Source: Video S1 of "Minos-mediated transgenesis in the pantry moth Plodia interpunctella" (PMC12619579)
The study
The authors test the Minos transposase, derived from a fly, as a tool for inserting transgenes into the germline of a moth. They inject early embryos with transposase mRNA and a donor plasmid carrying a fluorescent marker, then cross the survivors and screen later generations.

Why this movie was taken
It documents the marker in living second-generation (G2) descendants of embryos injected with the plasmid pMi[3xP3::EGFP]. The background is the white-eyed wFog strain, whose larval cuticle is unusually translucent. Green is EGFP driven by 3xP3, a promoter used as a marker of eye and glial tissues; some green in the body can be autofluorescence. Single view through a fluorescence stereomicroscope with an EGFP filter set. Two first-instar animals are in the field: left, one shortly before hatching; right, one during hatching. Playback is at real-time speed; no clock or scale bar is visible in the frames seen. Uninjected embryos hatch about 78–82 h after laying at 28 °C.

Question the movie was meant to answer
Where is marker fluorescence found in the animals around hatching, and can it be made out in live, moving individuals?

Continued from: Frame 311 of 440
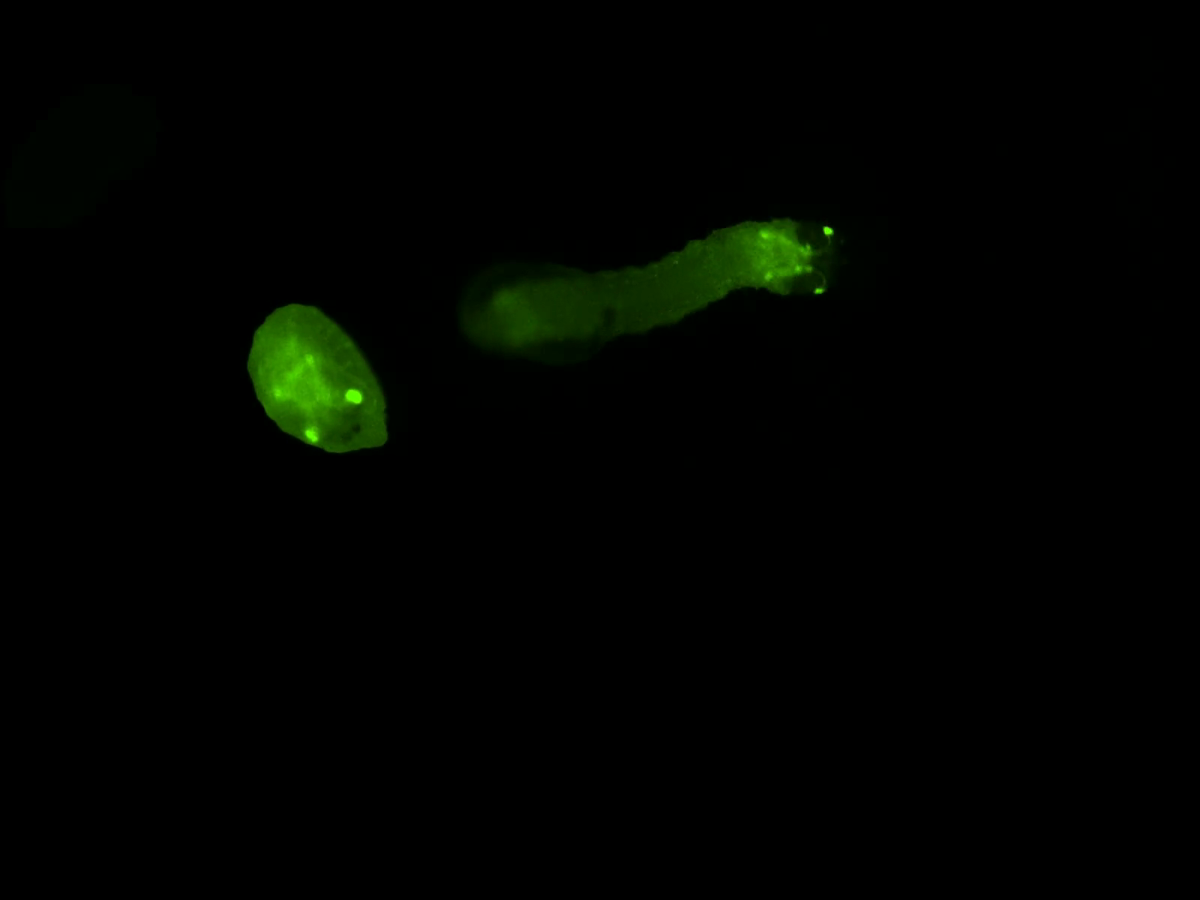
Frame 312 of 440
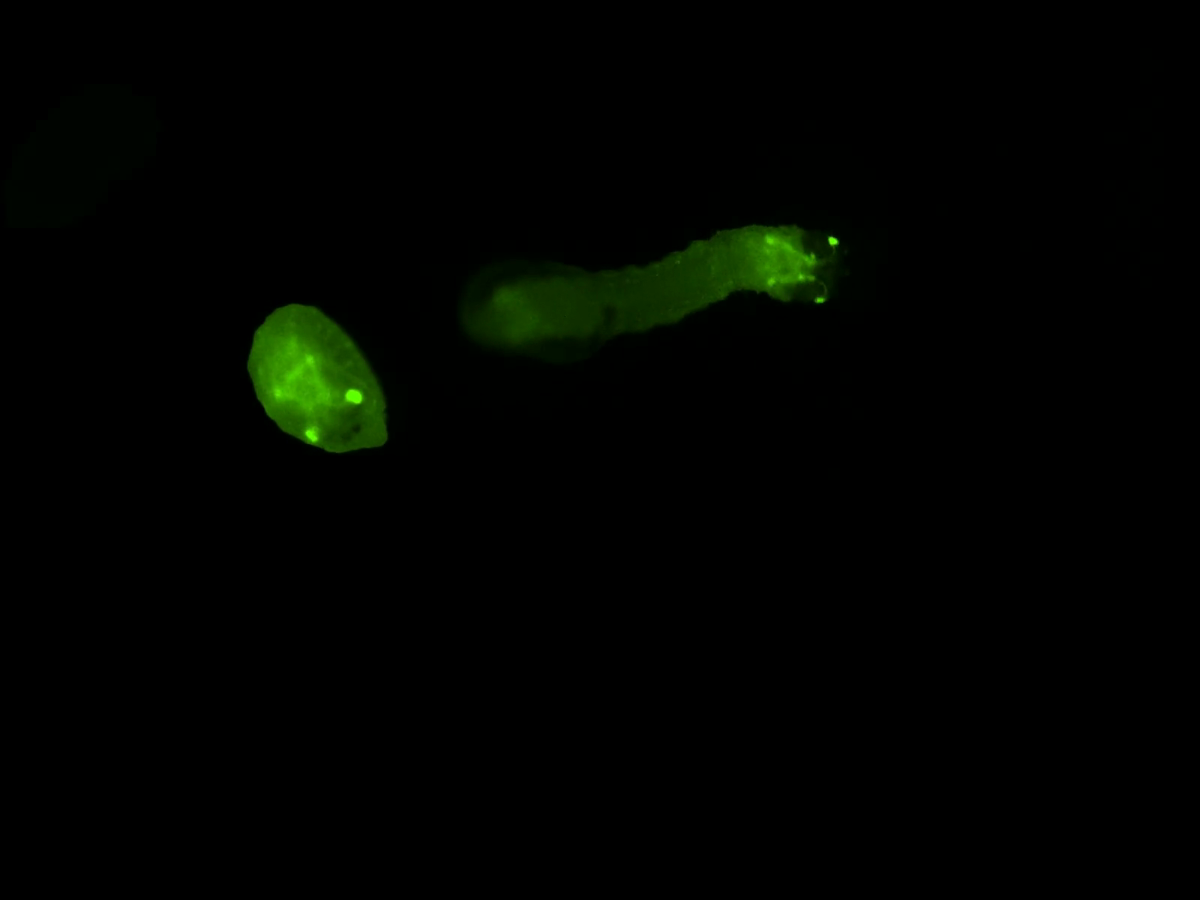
The hatching larva continues the fold it began at the end of the last interval, carrying its head and front thorax farther toward the concave flank. Longitudinal muscles there are probably still shortening, because the cuticle gathers into a sharper indentation behind the bright mesh. The displacement is largest at the stemmata, smaller at the rear patches and almost absent in the mid-trunk. The abdomen, chorion and dark mark at the shell mouth hold still, so the shallow S deepens locally with no exit gained.

The line between the stemmata and the line between the rear patches tilt by about the same small amount, and both eye processes keep their curves. The head and front thorax therefore turn nearly as one block, with the hinge behind the mesh. In the earlier hook, by contrast, the head moved on the neck. The larva can apparently bend at either level, perhaps through separate segmental muscle control.

The unhatched sibling remains still.

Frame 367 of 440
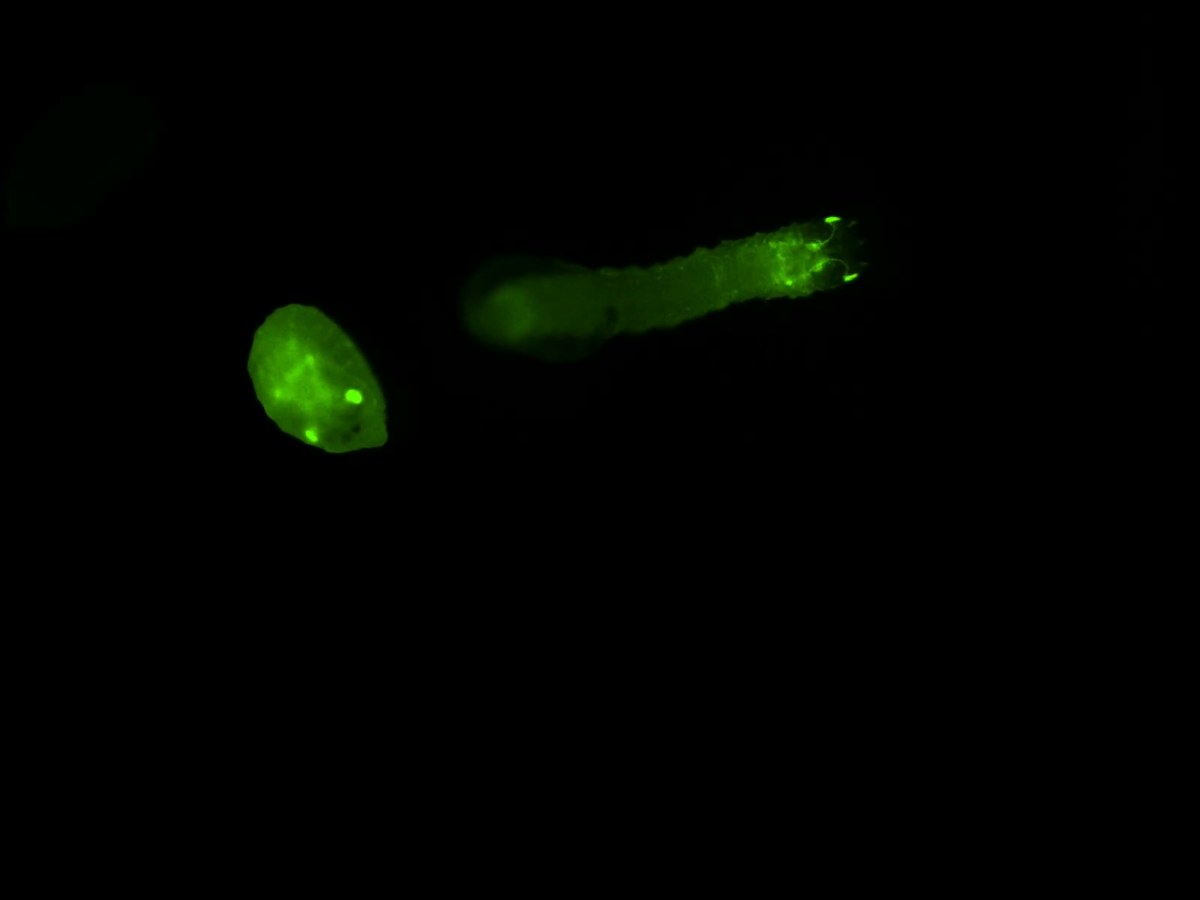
The hatching larva releases its front fold and straightens its trunk, probably as the contracted flank muscles relax while internal fluid pressure and opposing muscles extend it. Most of the reach comes early, and the indentation behind the mesh smooths away. The front then drifts slowly outward and draws back slightly as the head turns. The abdomen and chorion barely move and the dark mark stays at the shell mouth, so straightening accounts for most of the added reach, with no clear exit.

The slow phase and sharper focus give a clear view of the marked anatomy. Both stemmata end bright and elongated, perhaps because each row of small eyes is seen edge-on. Each curved process runs unbroken into an EGFP-bright knot, and the strands and rear patches behind surround a dimmer centre. That paired frame favours labelled tissue around the brain or anterior ganglia, perhaps glia. The fine cross-line farther back along the trunk, in contrast, could be a segmental cuticle fold.

The unhatched sibling stays still, its eyes clearly marked.

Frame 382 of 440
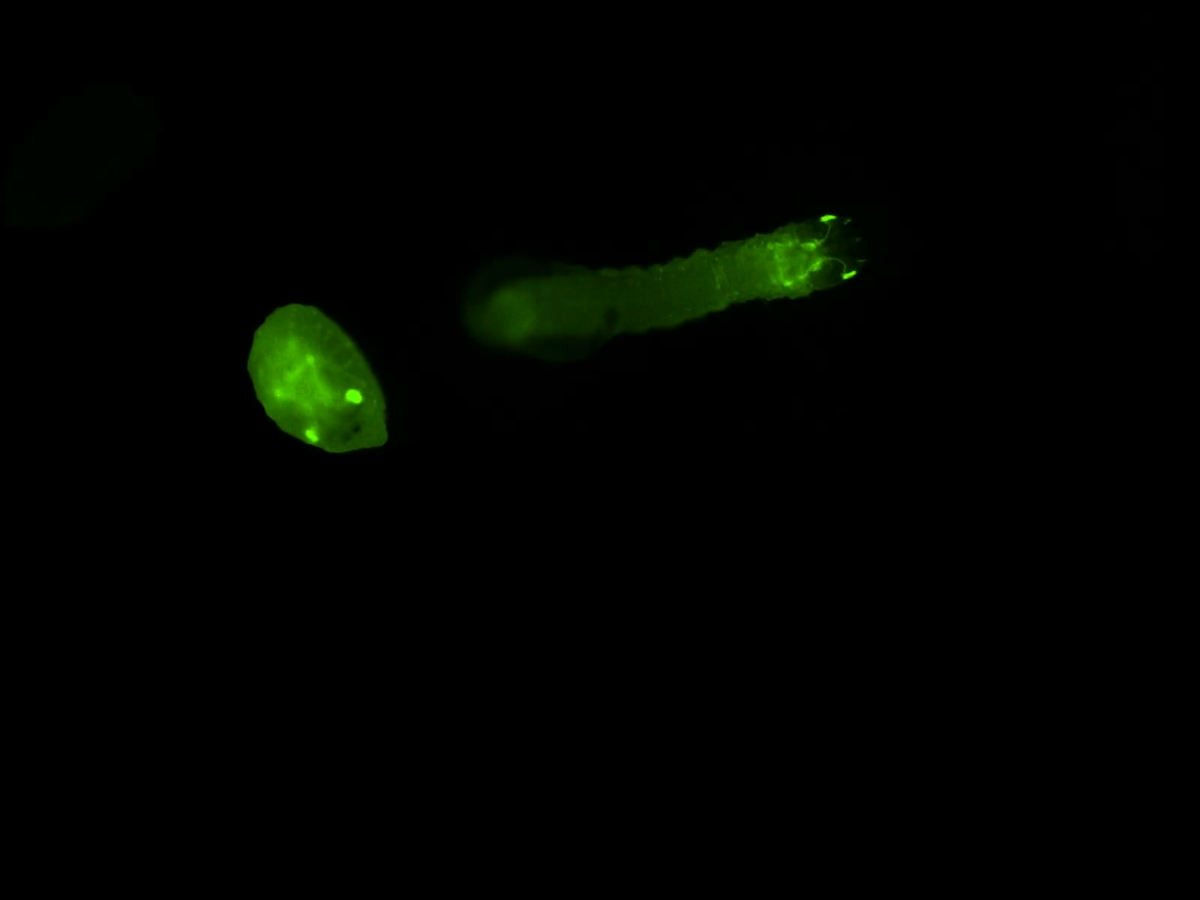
The hatching larva nearly holds its extended posture, drawing its head back slightly and turning it a few degrees toward one flank. One stemma retreats more than the other, so neck or thoracic muscles on that side are probably shortening a little more. The abdomen, chorion and dark mark at the shell mouth stay put, so the larva gains no exit; this may be a lull between bouts of effort.

As the front settles back, the fine cross-line farther along the trunk sharpens into a close pair of lines and the flank scallops stand out more. Slight shortening of neighbouring segments would gather soft cuticle this way, which supports the fold reading, although a small focus change could add to it. Both eye processes and their knots, in contrast, stay bright and connected with little change of shape, as expected of labelled internal tissue. Whether axons or glia carry the EGFP remains open.

The unhatched sibling stays still, its eye signal steady.

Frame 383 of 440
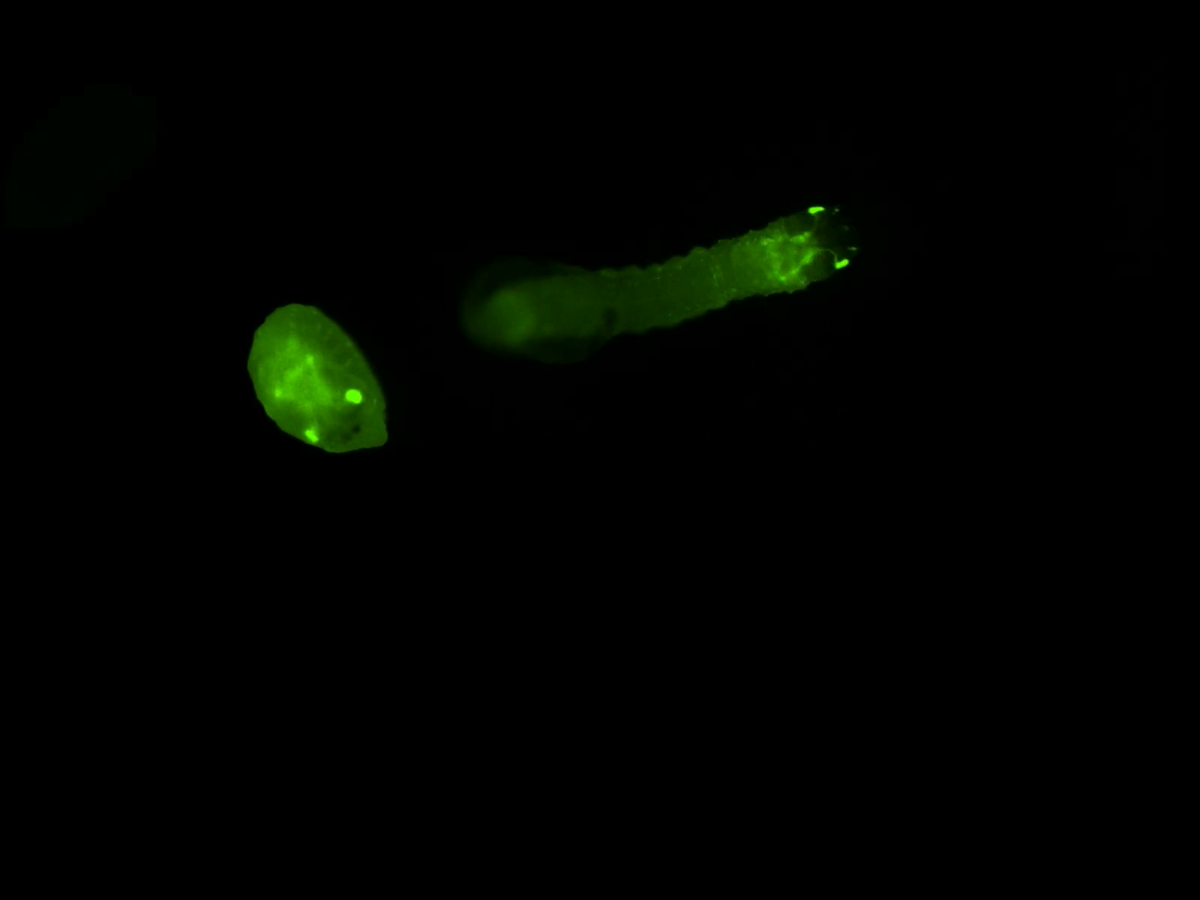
The hatching larva draws its head and front thorax back while turning them toward one flank, extending the small retraction of the last interval in one quick step. Longitudinal muscles on that side are probably shortening more than their opposites. The stemmata move most, the rear patches about half as far and the mid-trunk cross-line less still, so shortening is shared along the front segments. The chorion and the dark mark at its mouth barely shift, and no exit is gained.

Each stemma stays about as far from its knot, but the knots close slightly on the rear patches. The marked frame therefore seems to yield lengthwise, as soft tissue spanning several segments might, although tilt could foreshorten it. One eye's process fades while its stemma stays bright, fitting a small roll or focus change.

The cross-line softens despite further shortening, so its earlier sharpening is weaker support for a compressed fold than I suggested. The unhatched sibling remains still.

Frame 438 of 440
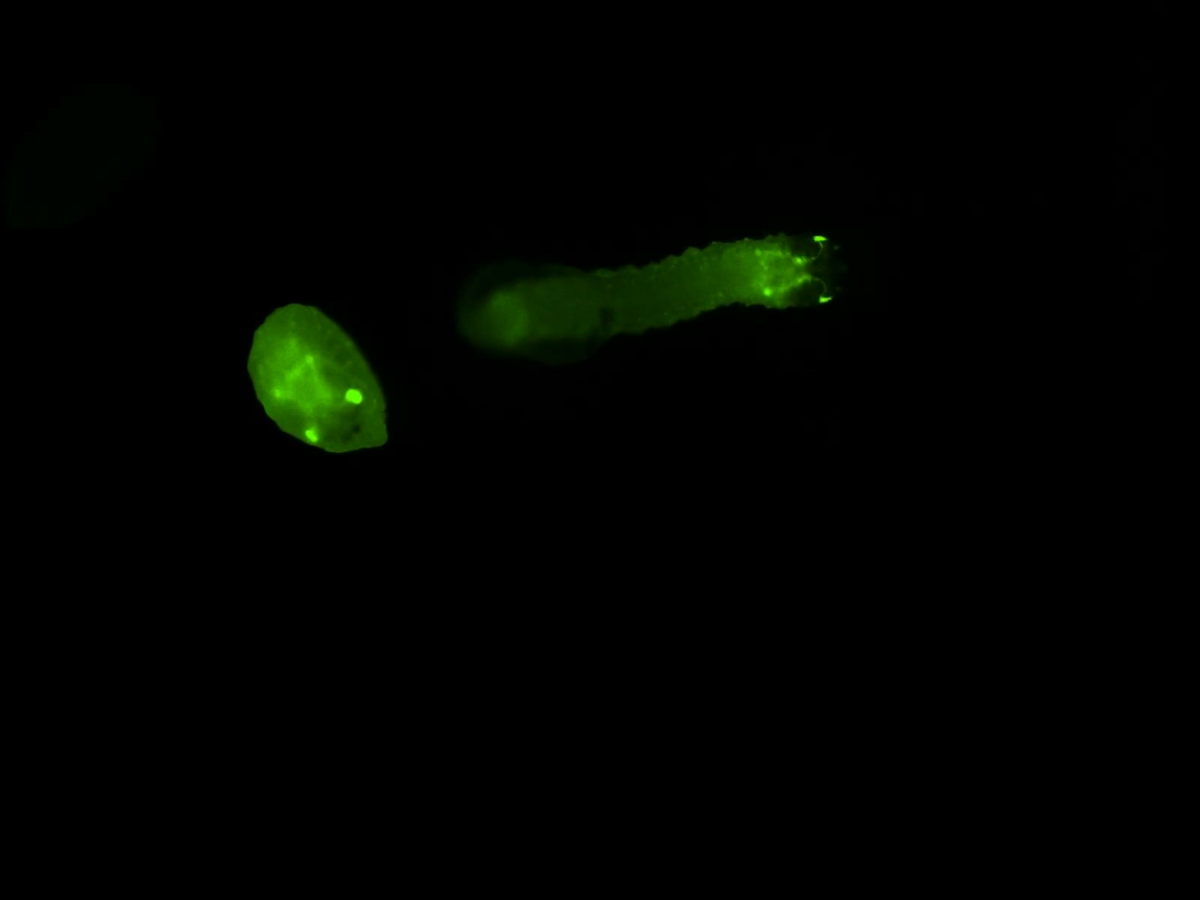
The hatching larva moves its head out of the focal plane, holds it there, then swings its front end toward the opposite flank, pauses, and unbends partway. Longitudinal muscles on that flank probably shorten and then relax, as the cuticle indents behind the head and smooths again. The chorion and dark mark slip back only slightly together, so the larva is still searching from a yielding anchor and has not hatched by this point.

During the hold, both stemmata broaden and their processes vanish; all return sharply with the swing, so defocus explains the loss. The tilt makes foreshortening a better explanation than tissue yielding for the knots closing on the rear patches last time.

The paired eye–process–knot–strand layout returns intact, while the trunk cross-line does not, favouring labelled internal tissue for the former. The stemmata stay readable throughout, but the finer processes need a favourable view, and axons cannot be separated from glia. The unhatched sibling remains still, its eyes marked.

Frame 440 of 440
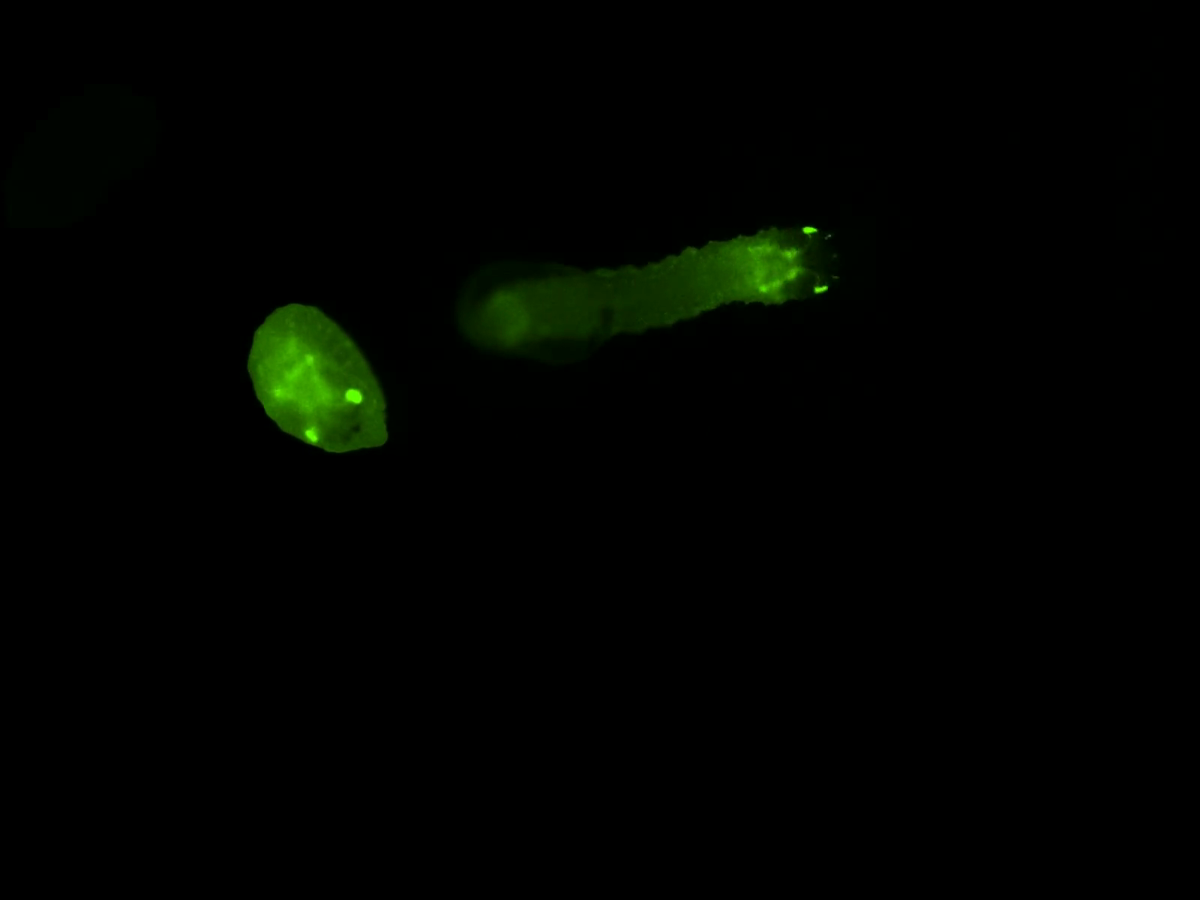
The hatching larva continues to unbend, carrying its head farther from the flank it had curled toward and drawing it slightly back. Most of the move comes in the last step and is largest at the stemmata, about half as large at the rear patches and nearly absent in the mid-trunk. Opposing muscles of the front segments are probably shortening, although a head tilt could account for some of the retraction. The chorion and dark mark stay put, so the movie ends with the abdomen still in the shell.

Both eye processes thin and partly fade while the stemmata stay bright, and small specks sharpen at the front of the head. That points to a tilt through the focal plane rather than EGFP loss; the specks may be autofluorescent mouthparts, antennal tips or bristles.

The unhatched sibling remains still. The stemmata are thus the dependable live marker in both animals; the paired tissue behind the head fits brain or glia but remains unidentified.

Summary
A caterpillar leaves the egg by moving its body wall muscles against internal fluid pressure. Here the hatching larva has its head and much of its trunk free from frame 1, while its abdomen, about a third of its visible length, stays in the chorion to frame 440. It hooks its front end sideways by frames 107–109, draws its rear in to form a U at 135–138, bends almost to a right angle by 192, opens into a shallow S by 216, jerks sideways at 219 and extends by 274. Later bends are mostly local to the thorax (311–312). Longitudinal flank muscles probably shorten and relax in turn. The loose shell shifts and tilts during many earlier swings, so it is a yielding anchor; reach comes from unbending, with no clear exit gained.

3xP3-driven EGFP marks the stemmata throughout. Thin processes, probably stemmatal nerves, link them to paired tissue behind the head. Spots fade and return within a few frames as the head rolls, too fast for changed expression. The unhatched sibling shows two bright stemmata and a dimmer branched framework behind them. It stays nearly still apart from one tip of about 5° with its shell (134–135), in the same step as a kick of the neighbouring shell. Frame interval is not given, so times are frame numbers.

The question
The movie answers the question partly. It clearly shows marker in both stemmata before and during hatching, readable through the shell (frame 1 onward) and in a moving larva (1, 216, 312, 440). One eye can be hidden by rolling (108), so a single view may miss it. The finer processes need good focus and angle (216, 367) and vanish during defocus between 383 and 438. In another movie of this study, larvae with 3xP3::mCherry show the same curved process joining each eye to bright tissue behind, so this layout probably follows the promoter rather than autofluorescence. Earlier work reported 3xP3::EGFP in stemmata and central ganglia of first-instar Plodia, interpreted as glial [PMC9816379]. The paired tissue here is consistent with brain or anterior ganglia, but neurons and glia cannot be separated. Diffuse body signal is unresolved without a nontransgenic control of the same age. The eye signal is saturated, so its strength cannot be compared between animals. Two animals cannot show how reliable the pattern is, and the movie alone does not prove Minos insertion.

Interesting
1. The eye processes bow into loops that change shape but stay connected as the head turns (72, 108, 216). Slack may protect the stemmatal nerves from strain. I am fairly confident that they are nerves, less so about this function. Axon and glial staining, plus three-dimensional live imaging, would test both.

2. The bright knots lie at the back of the head, and the paired patches extend into the front trunk (312, 367). Crowding in a tiny larva may push part of the brain or neighbouring ganglia backward, as in the smallest beetles, whose brain is displaced into the thorax [PMC9613543], or the patches may be thoracic tissue. Confidence is low to moderate. Confocal sections with neuronal, glial and nuclear markers, compared across instars, would decide.

3. The larva bends repeatedly, at the neck or behind the bright tissue, without gaining exit. These swings could be searching for grip, with a different motor pattern completing hatching. The lack of progress is clear; its purpose is a guess. Longer films on smooth and textured surfaces, with muscle calcium imaging, would test this.

